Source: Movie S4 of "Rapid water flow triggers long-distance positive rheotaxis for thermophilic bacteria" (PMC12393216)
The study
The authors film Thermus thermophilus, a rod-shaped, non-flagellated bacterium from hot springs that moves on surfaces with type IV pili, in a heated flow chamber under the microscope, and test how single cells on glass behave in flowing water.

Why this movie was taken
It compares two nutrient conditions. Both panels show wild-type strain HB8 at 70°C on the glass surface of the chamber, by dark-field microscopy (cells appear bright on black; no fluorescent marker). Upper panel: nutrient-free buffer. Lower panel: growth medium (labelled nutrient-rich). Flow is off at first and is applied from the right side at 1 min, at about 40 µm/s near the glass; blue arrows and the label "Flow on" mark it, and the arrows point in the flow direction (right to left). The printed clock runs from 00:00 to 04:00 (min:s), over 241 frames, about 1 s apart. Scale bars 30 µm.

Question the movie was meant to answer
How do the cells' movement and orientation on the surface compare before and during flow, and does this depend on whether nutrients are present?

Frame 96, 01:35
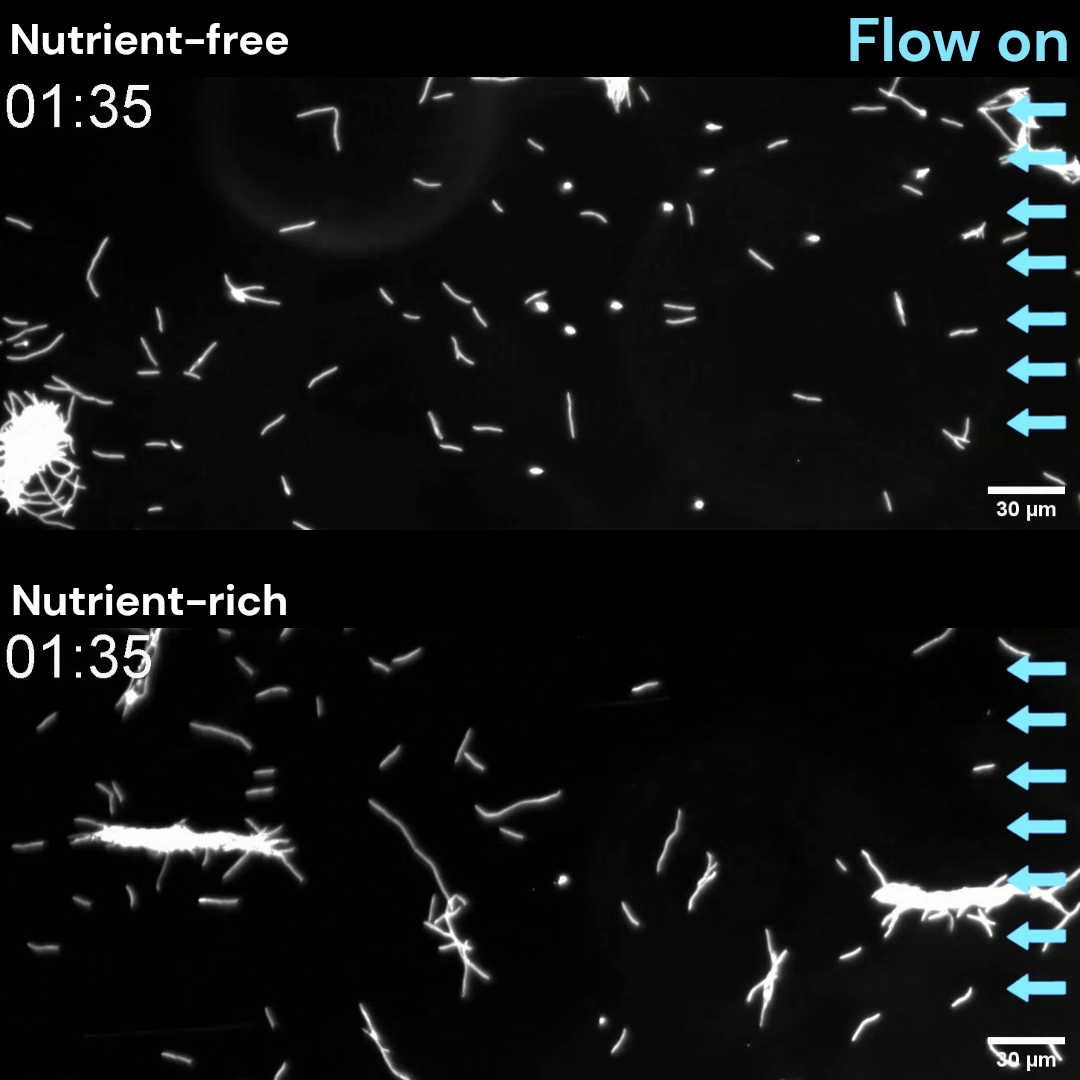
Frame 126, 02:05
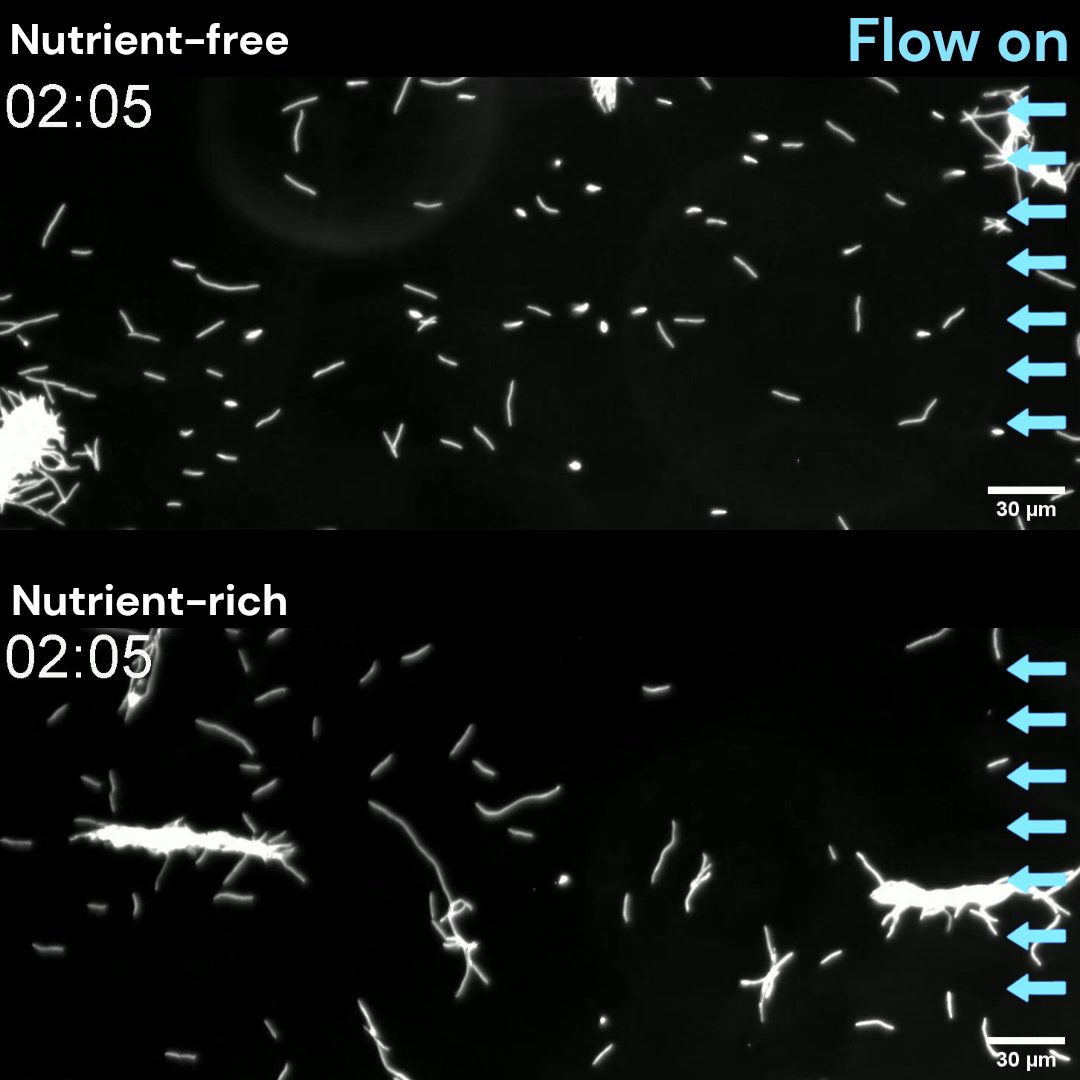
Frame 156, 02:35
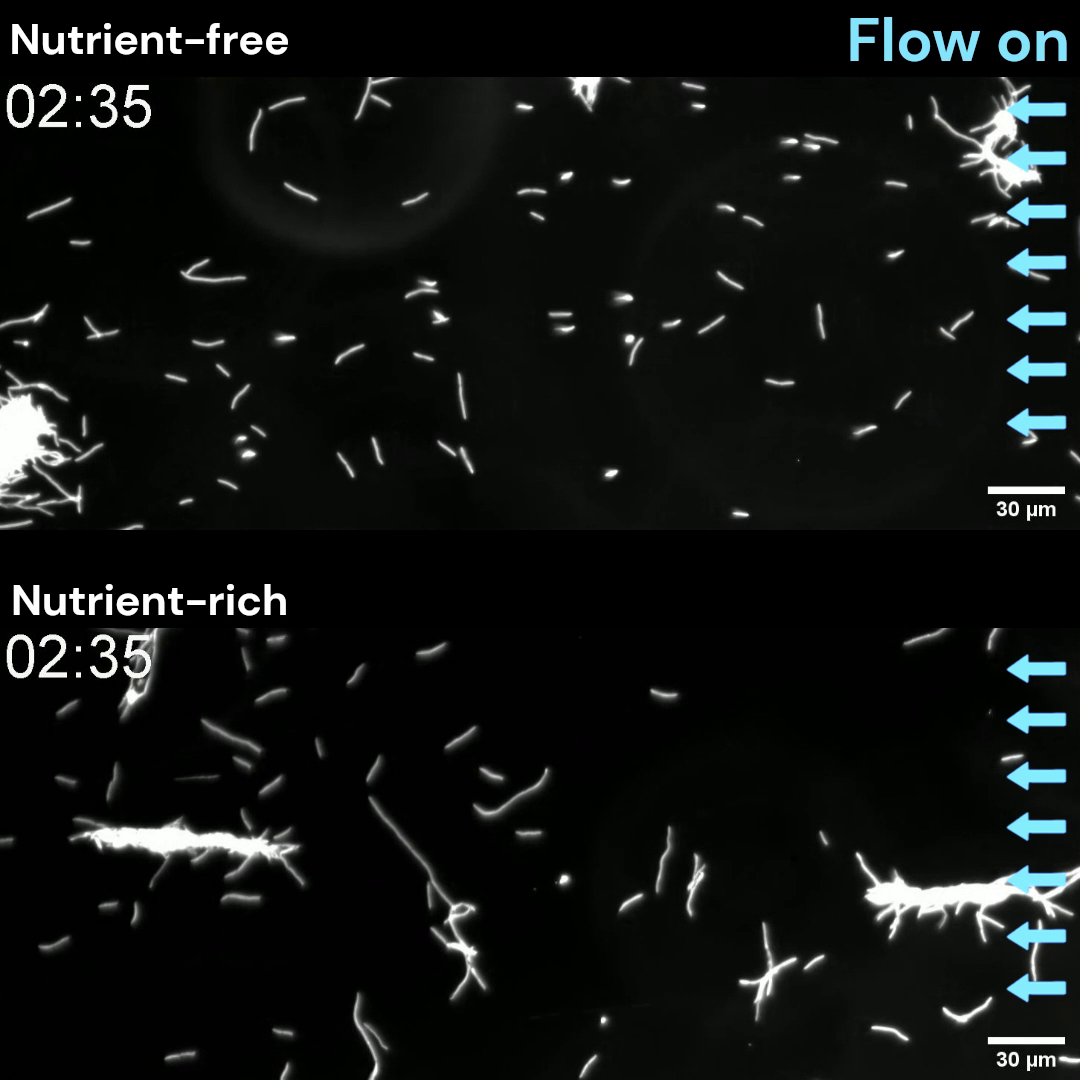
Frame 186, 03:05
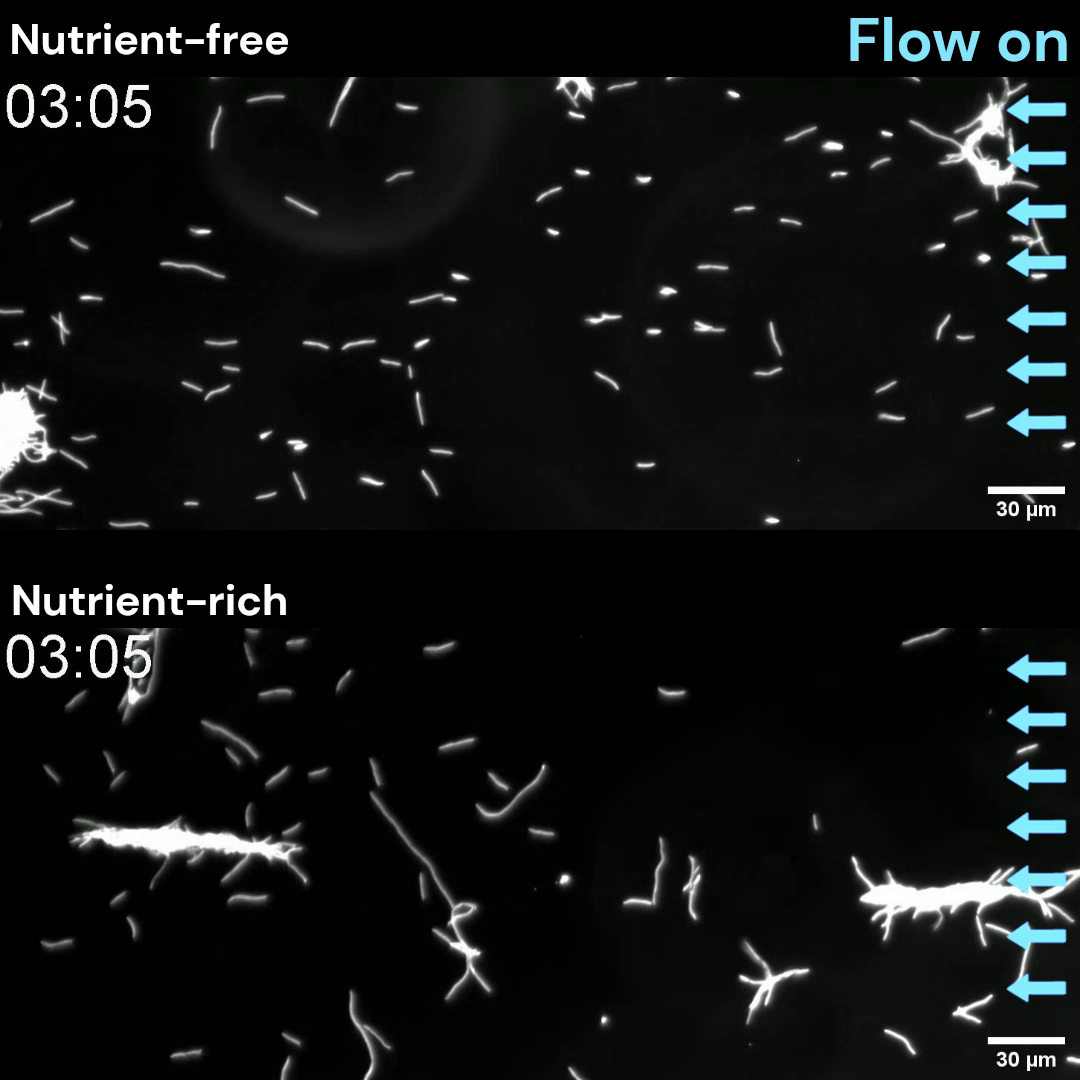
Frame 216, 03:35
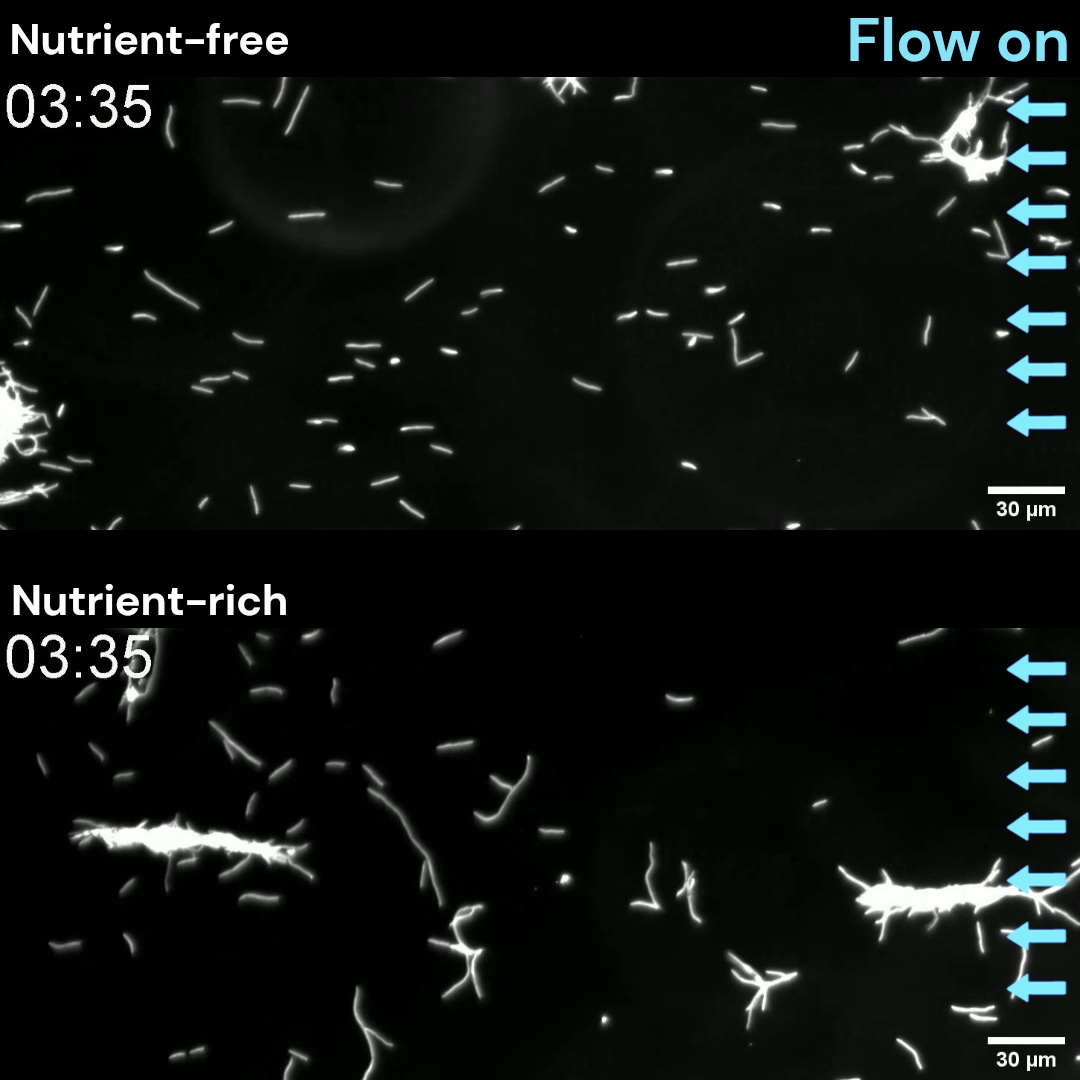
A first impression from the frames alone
Single cells walk upstream against the flow for minutes, in buffer. Seen: after a slow start, many bright compact or leaning cells advance against the flow at about 0.2-0.6 µm/s until the movie ends, with little sign of fading or reversal. Before flow, headings were mixed. Established: drag acts downstream, and twitching bacteria pull themselves by retracting type IV pili. Inference: an upstream pole anchors and pulls while drag trails the body, so passive steering could give positive rheotaxis. Active sensing of flow is not excluded.

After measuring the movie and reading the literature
Hot-spring bacteria crawl upstream, as already published
In nutrient-free buffer, most Thermus cells that look short and bright, probably standing or leaning on one end, crawl against the current for minutes while most cells lying flat drift with it; the movie shows this, and it is the main published result of the source paper.

What the movie cannot test comes first: there is no flow reversal, no labelled pilus and no second field, so the cause of the steering is not shown here.

What it does show is clear. Under flow in buffer, Thermus cells split by posture. Short, bright objects, taken to be cells leaning or standing on one end, go upstream: 20 of 21, 17 of 18, 19 of 23 and 19 of 22 in four snapshots, at a median of 0.38 µm/s. Dim, flat cells mostly do not: 9 of 33, 9 of 35, 9 of 38 and 15 of 37. The two streams pass one another, and a fixed speck stays still, so this is not stage drift. The longest upstream tracks cover 24-74 µm without a backward spell, and speed does not fade.

Several measurements narrow the first reader's account. Only about half of all tracked objects go upstream, and a quarter to a third go downstream. The stream begins near 95-100 s on the clock, not at frame 79, and at 80-100 s only 2 of 6 bright cells moved upstream. Bright cells had a brief upstream lean before flow. Of 25 tracks followed through the onset, 9 ended upstream, and 1 of 6 that had been moving downstream reversed. The nutrient-rich panel creeps slowly upstream with and without flow (all).

An independent movie agrees. In the wild-type panel of S5, 5 of 5 short tracks went upstream and 6 of 6 longer ones downstream, a small sample split after looking. None of 29 tracks in the three motor-mutant panels exceeded 0.07 µm/s.

The mechanism, an anchored pole pulling by pili while drag trails the body, rests on the paper: cells without pili never stand, motor mutants barely move, and pili of fixed cells are biased upstream. Active sensing stays open.

None of this is new. The paper's title and Fig. 1 report it, with 17.1 µm/min for vertical and -9.3 for horizontal cells and one reversal per 100 minutes. A review by the same group repeats it, and a model predicts passive upstream steering.

One side detail remains: compact bright cells sank to about 2 per frame, then rose to 15 roughly 30 s after flow started. With one onset in one field and no clear counterpart in S5, it is a lead, not a result. The finding handed over is the paper's headline and scores low.

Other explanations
1) Stage drift or tracking bias: excluded by the fixed speck and by opposite motion in the same frames. Under 1%.
2) Passive transport of the upstream cells: excluded, drag points downstream. Under 1%.
3) Active sensing of flow setting direction: not tested by any movie here; it needs flow reversal and signalling mutants. The paper says cells actively regulate vertical orientation but explains direction by tilting. About 7%.
4) Upstream bias present without flow: partly against the reading, since 7 of 13 bright cells went upstream at 0-20 s, but this vanished by 20-60 s, and speed and share are far higher under flow. About 2%.
5) Chemical cue from fresh buffer: untested; the species lacks a conventional chemotaxis gene set. About 3%; it could affect how many cells stand up.

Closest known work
PMC12393216 (source paper, opened): same cells, same result; nothing in the handed-over finding is left as new. PMC12024867 (same group's review, passages opened): upstream rheotaxis of T. thermophilus, vertical orientation as first step; cites Shen 2012 (Pseudomonas) and Meng 2005 (Xylella), neither opened because the searches did not return them. PMC6787227 (CFD-DEM twitching model, passages opened): same passive steering of an anchored rod, optimum near 0.1 Pa; differs in being a simulation of Pseudomonas-like cells, with no upright class in the passages read.

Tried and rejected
Frame differencing cannot tell upstream from downstream motion. The population mean hides the effect because two classes cancel. A 4.5 µm length cut found almost no cells because the halo enlarges images; 6-8 µm and peak brightness were used. A mean-intensity threshold detected nothing and was replaced by peak intensity. The unsplit S5 wild-type panel looked mixed (5 up, 4 down of 9) until split by length. S2 rejected as a replicate.

